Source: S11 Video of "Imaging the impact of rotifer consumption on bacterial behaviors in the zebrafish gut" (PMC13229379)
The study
The authors raise zebrafish larvae germ-free, colonise them with a single gut bacterial strain, feed them live rotifers treated with ultraviolet light to lower their microbial content, and use light sheet fluorescence microscopy in live, anaesthetised larvae to ask how food affects the behaviour of the bacteria.

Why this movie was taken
It shows the fed condition for Vibrio ZWU0020; S10 Video is the unfed counterpart. Wild-type larvae were inoculated at 5 or 6 days post-fertilisation with Vibrio constitutively expressing GFP, given rotifers three hours later, and imaged the next day. Single grayscale panel, GFP channel: bacteria are labelled, and gut contents and rotifers are also autofluorescent in this channel. The caption says the brightest non-motile regions are ingested rotifers. Every frame is the same single optical plane, spanning the midgut, so objects can enter or leave the plane. 101 frames at 50 frames per second, printed clock 0.00 to 2.00 s. Scale bar 100 µm.

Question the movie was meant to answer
How are the Vibrio arranged in the gut of a fed larva, and do they move, and if so how?

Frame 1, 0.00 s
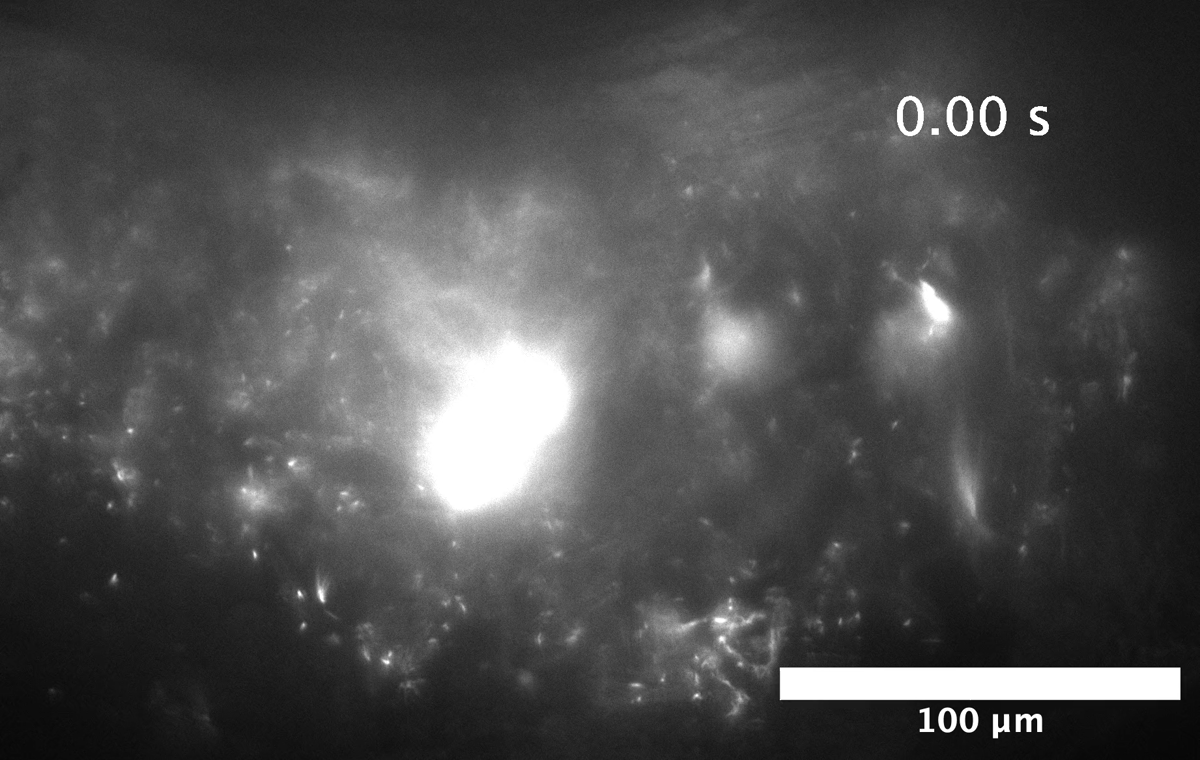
The system is the midgut of a larval zebrafish: a tube of epithelium around a lumen that holds mucus, food and a single bacterial strain. Vibrio ZWU0020 is known from earlier work in unfed larvae as a mostly planktonic, vigorous swimmer that uses its flagellum to hold its place against the flow and mixing driven by gut muscle. Food adds solid surfaces, nutrients and probably altered flow, any of which could make cells settle, clump or be carried along. Two seconds at 50 frames per second should separate self-propelled swimming, in independent directions, from gut contractions, which would shift neighbours together.

At this moment the lumen holds a meal. The saturated body, roughly 50 µm long, is best read as an ingested rotifer or part of one, and its glare could hide any bacteria on or near it. Around it, many separate specks a few micrometres long, the size expected of single Vibrio, are scattered through the lumen, so much of the population appears dispersed. A tangled cluster low in the gut could be aggregated bacteria or autofluorescent debris, and the hazier patches are probably food or out-of-focus cells. One frame cannot show which specks swim.

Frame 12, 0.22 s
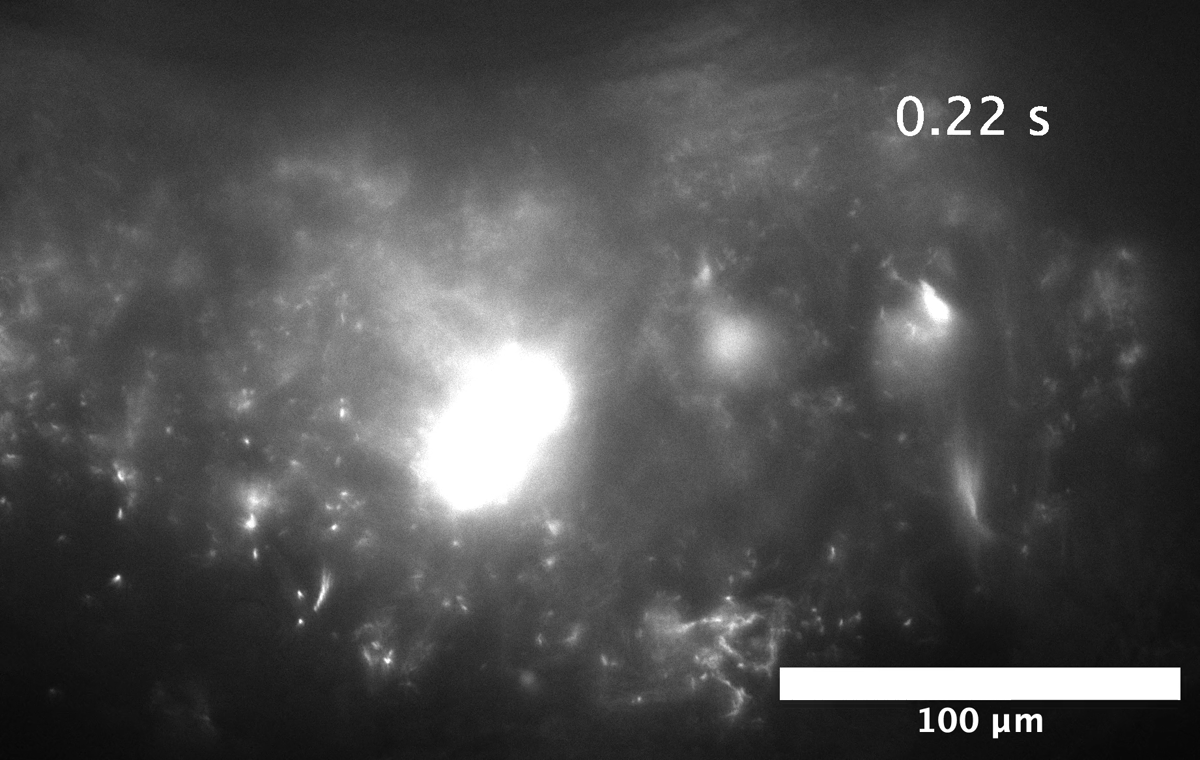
Vibrio are swimming actively through the fed lumen, and one cell shows it clearly. At the edge of the dense speck field, an elongated cell runs about 7 µm into open fluid between 0.06 and 0.12 s, reverses, and retraces nearly the same line by 0.20 s before stopping, at roughly 90 to 115 µm/s each way. A speck about 9 µm beyond its turning point moves less than 1 µm, so a current or gut contraction is an unlikely carrier. V. cholerae tracked in buffer also runs and reverses, at 94 µm/s on average [PMC8478464]. Elsewhere many specks between the meal and the gut margin shift, vanish or appear, often within 40 ms, while the rotifer, the inclusion and the larger hazy patches stay put; most cannot be followed singly.

Some cells hold position: a close pair of points near the lower margin persists, while a streak up to about 8 µm long beside it swings and changes shape, perhaps cells tethered to mucus or debris. The tangled cluster keeps its strands while bright specks on it come and go, suggesting a fixed scaffold that bacteria visit.

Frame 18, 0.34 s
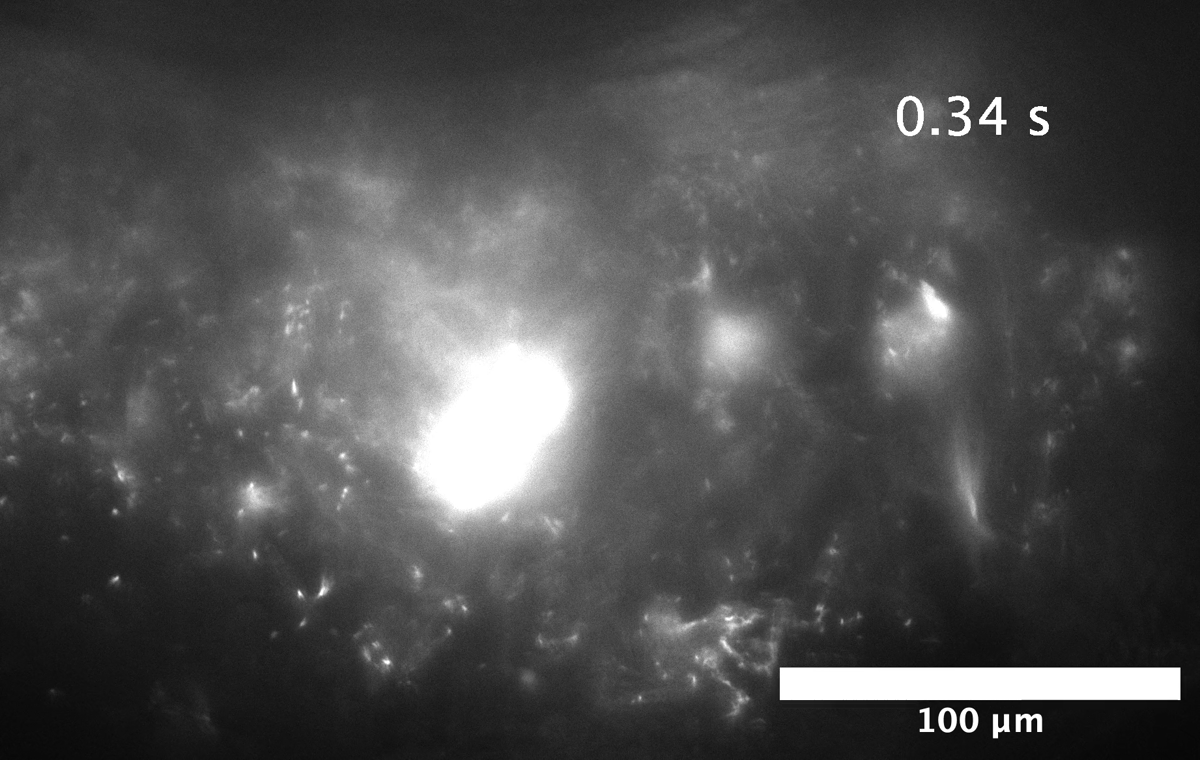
Vibrio keep moving among the food while the meal stays still, which strengthens the case for swimming over transport by gut contraction. Beside the small bright inclusion, a few short specks show up against its hazy patch by 0.30 s and shift a few micrometres over the next 40 ms, while the inclusion does not move. That is far too fast for diffusion and within the range of flagellar swimming, though a very local current remains possible. New specks also come into focus on the flank of the rotifer nearest the dense speck field, so food surfaces do not visibly exclude swimmers.

Other cells or strands look held. The streak near the lower margin lengthens, then shortens to about half its length without leaving its spot, as expected of something tethered and swivelling or tilting through the plane. A larger tapered streak below the inclusion flares and narrows above a nearly fixed tip; it may be bacteria on a strand, or loose food. One isolated speck barely moves, probably a stuck or resting cell.

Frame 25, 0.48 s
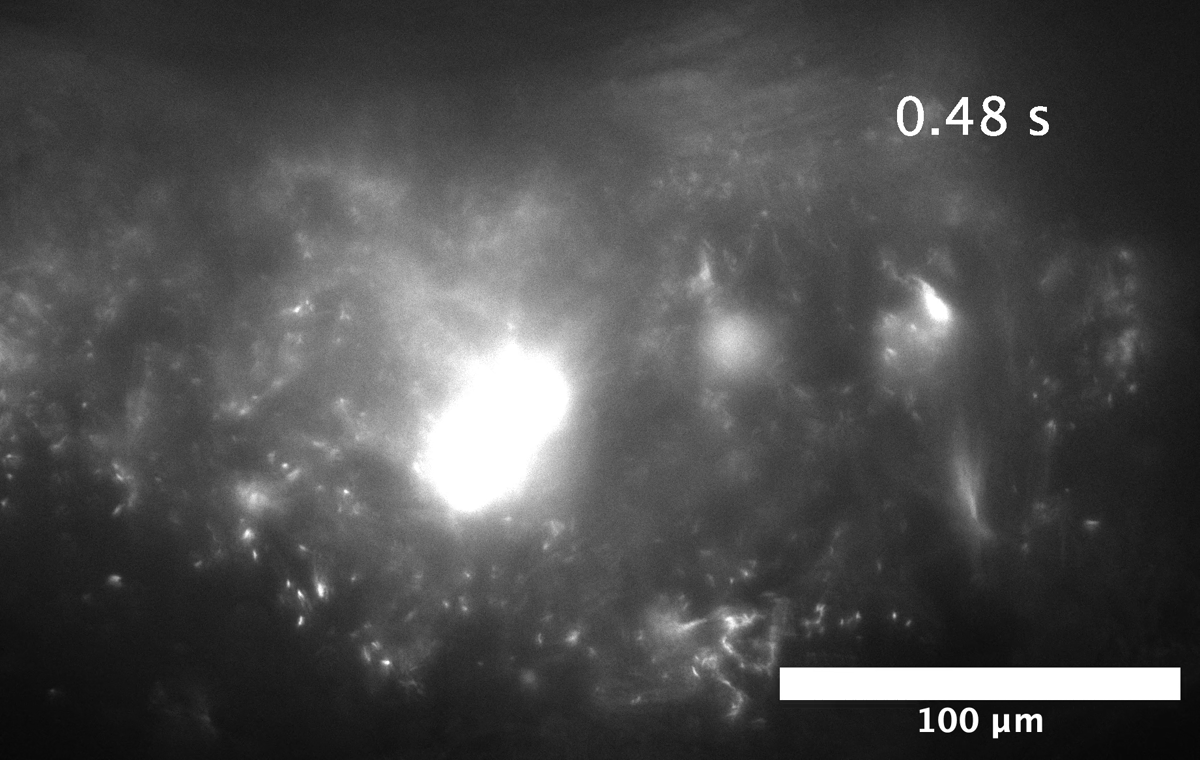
Vibrio keep turning over around the food while the gut and its meal hold still, so this looks like sustained swimming rather than a single burst. On the hazy patch beside the small inclusion, two or three specks flare by 0.38 s, fade by 0.40 s, and a dimmer set shows at 0.44 s. Cells are probably crossing the thin plane, or tumbling within it, close to the food surface; a brief visit does not show attachment. The cluster of specks on the rotifer's other side, toward the dense field, has largely been replaced, and a lone elongated cell has come into the open lumen past the tapered streak, moving about 2 µm in 20 ms.

Near the lower margin, the streak bends into a curved arc about 10 µm long at 0.40 s, then shortens to about 4 µm by 0.48 s without its base leaving the spot, which supports one anchored, flexible object. Beside it a new speck shifts about 3 µm toward the persistent pair between 0.40 and 0.44 s and then stays put, as a swimmer would if it caught on mucus or debris. The isolated speck, the tapered streak and the tangle's strands stay in place, so a held fraction coexists with the swimmers.

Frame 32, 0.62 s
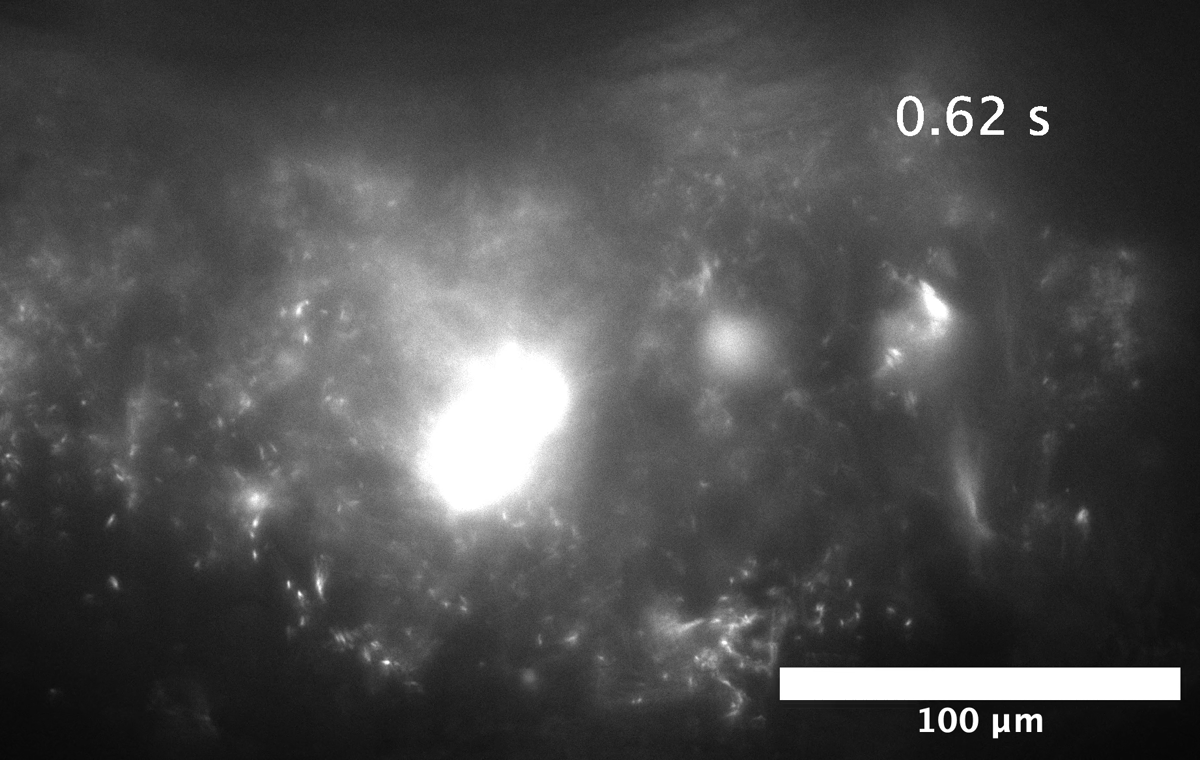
Vibrio keep visiting the food rather than settling visibly on it. Beside the small inclusion, specks over the hazy patch persist through 0.52 s, are gone at 0.56 to 0.58 s, and a brighter pair or small clump appears at the patch's lower edge by 0.62 s. The inclusion and patch hold still throughout, so gut movement shifting the food through focus is unlikely. New swimmers may be arriving, or the same cells may be circling or pivoting at the surface; single-plane imaging cannot separate these. Food could slow passing cells or offer nutrients, but two seconds cannot test that.

Near the lower margin, the streak lengthens again to about 9 µm at 0.56 to 0.60 s and then begins to shorten, always from the same base, as a tethered object pivoting through the plane would. The speck that joined the persistent pair has not moved, so it now looks caught rather than passing. The isolated speck changes its tilt and shifts by about 1 µm, more like a resting rod turning slowly than a firmly held cell. The rotifer and the tangle's main strands remain fixed.

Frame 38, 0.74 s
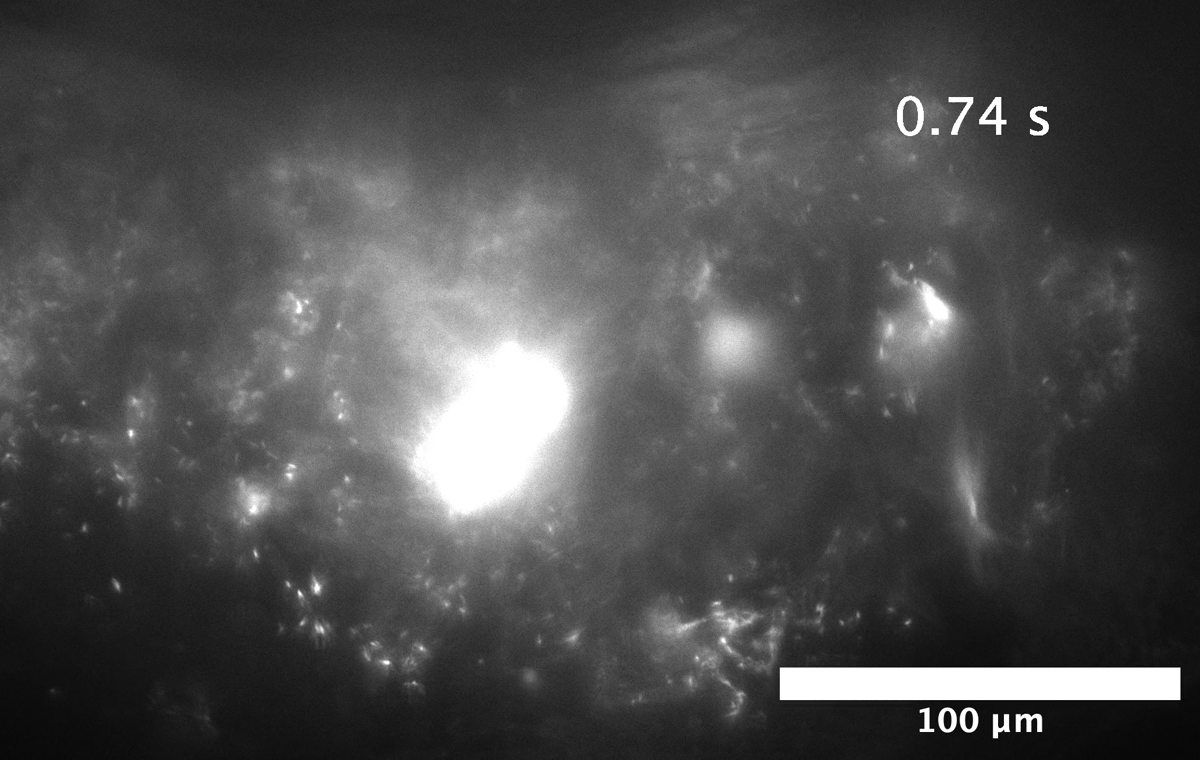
Individual Vibrio are probably swimming in and out of a still, food-filled lumen, and another object can be followed briefly. The small bright body in the open lumen past the tapered streak, one or two cells, shifts about 8 µm toward the inclusion's level between 0.62 and 0.68 s, blurring as it leaves focus. That is roughly 140 µm/s, above the 94 µm/s average reported for V. cholerae in buffer [PMC8478464] but plausible for a vigorous swimmer. A speck less than 5 µm from its path stays put, so a current is unlikely to be carrying it, unless that neighbour is held.

At the food, the clump on the hazy patch's lower edge fades by 0.68 s, and by 0.74 s separate specks lie along the patch's side facing the rotifer. The clump was therefore a passing visit in this plane, not stable aggregation. Near the lower margin, the streak shortens to a compact body about 3.5 µm long on the same base, while a separate splayed body, probably several cells, comes into view 10 to 14 µm below it from 0.66 s. The tangle's strands remain in place, and the isolated speck only creeps by about 1 µm.

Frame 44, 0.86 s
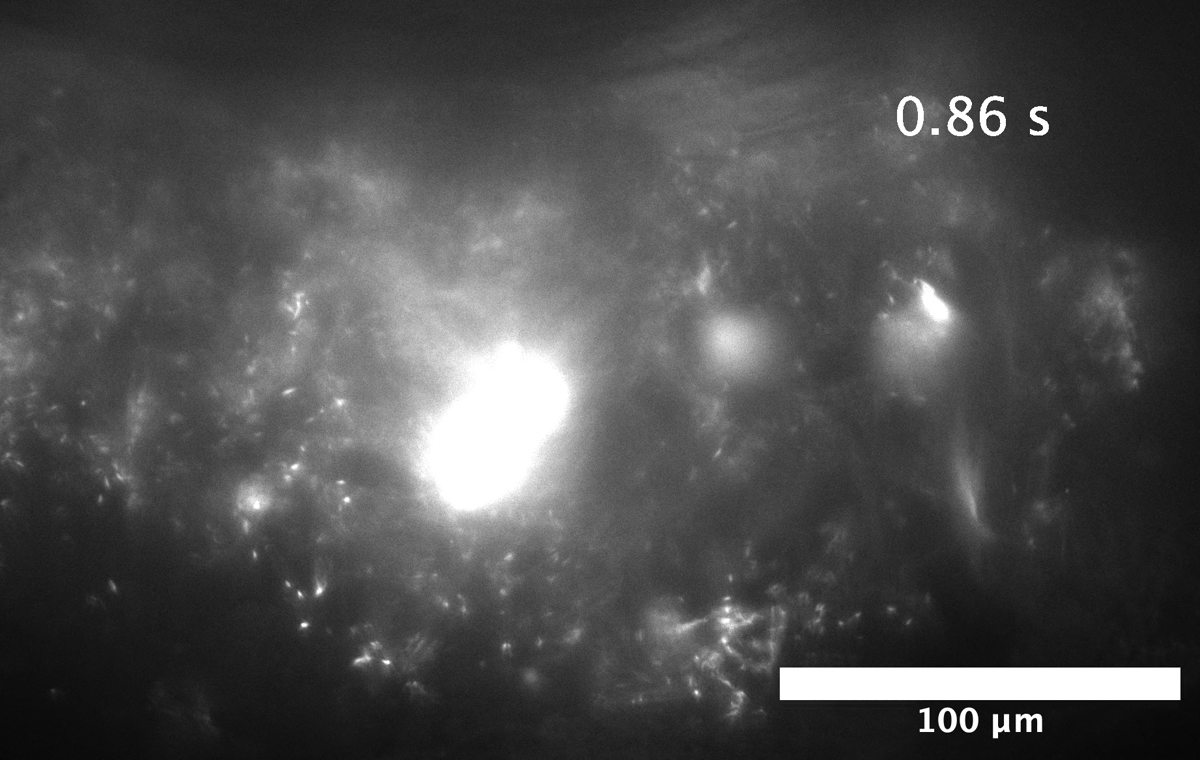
Vibrio continue to pass the food without visibly accumulating on it. The specks on the side of the hazy patch facing the rotifer thin out by 0.78 s, a new group appears higher on the same flank at 0.80 to 0.84 s, and almost all are gone from the plane by 0.86 s. The inclusion and patch do not move, so this is the third brief visit in under half a second, which fits cells skimming or circling a surface better than attachment. A small eddy around the food could do the same. A short strand at the inclusion's upper edge persists throughout, perhaps mucus or food debris.

Farther along the gut, a loose group of specks brightens and fills in with haze from 0.84 s. More cells have probably entered or neared the plane there; with neighbouring food still, a wholesale gut shift is unlikely. Near the lower margin, the splayed body below the streak has gone by about 0.82 s, a passing group, whereas the streak's compact base and the specks beside it hold their places. Transient and anchored bodies therefore lie within about 10 µm of each other.

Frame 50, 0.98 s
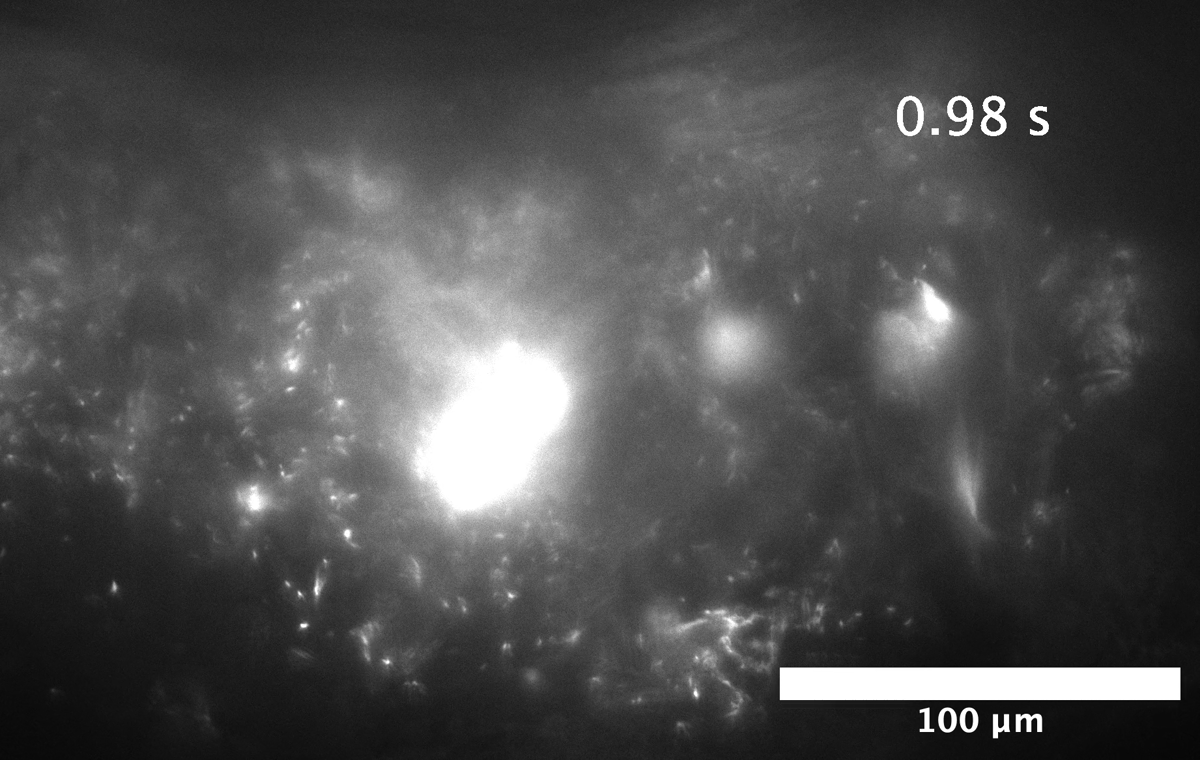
Swimming and held Vibrio lie within micrometres of each other near the lower gut margin. A bright elongated body, one or a few cells, slides about 6 to 7 µm between 0.86 and 0.90 s and has all but left the plane by 0.92 s, while a speck within about 7 µm of where it started stays put. That is roughly 160 µm/s, fast but consistent with swimming, although an attached neighbour would not reveal a weak current.

Beside the persistent pair of points, the streak regrows from the same base: it fans out at 0.88 s, becomes a curved strand about 10 µm long at 0.92 to 0.94 s, then splays and shortens by 0.98 s. This repeats its earlier lengthening and shortening and favours a flexible or pivoting anchored object, perhaps chained cells or bacteria on mucus, though its identity is uncertain.

On the rotifer's flank toward the dense field, specks rearrange nearly every frame around a clump that keeps its place, while the meal stays still.

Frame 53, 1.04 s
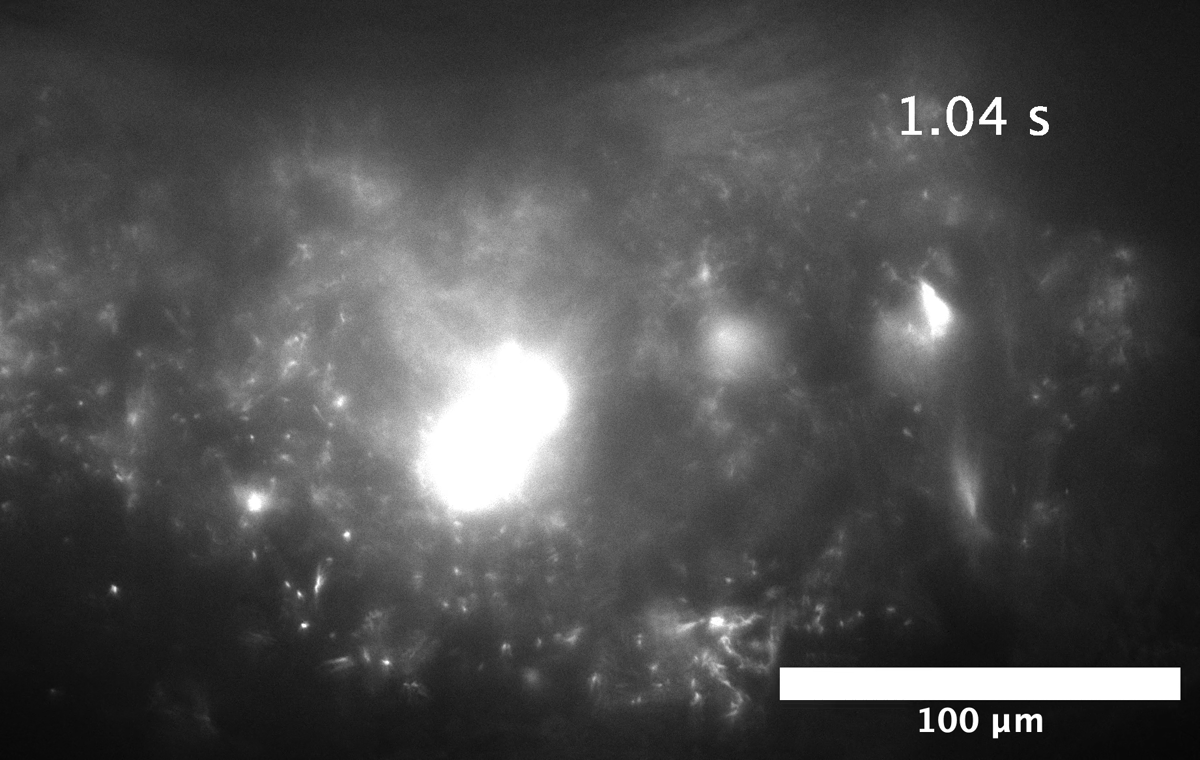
Vibrio are probably crossing close to the food again, now right beside the small inclusion. A patchy group of specks lies along the hazy patch's upper edge at 1.00 s, only one or two remain at 1.02 s, and at 1.04 s the inclusion's bright area widens toward the patch. Its tip and the neighbouring tapered streak hold their places, so a gut shift is unlikely. Cells overlapping the inclusion in the plane would explain the widening, but a slight tilt of the food could too, and one frame cannot decide.

Below the patch, a small pair of specks moves about 2 to 3 µm away from it between 1.02 and 1.04 s. If these are the same cells, that is again about 100 µm/s. Farther along the gut, elongated cells at the group's edge are gone by 1.02 s, so that gathering also turns over.

The streak by the persistent pair, the isolated speck and the tangle's strands stay put, so the held fraction persists.

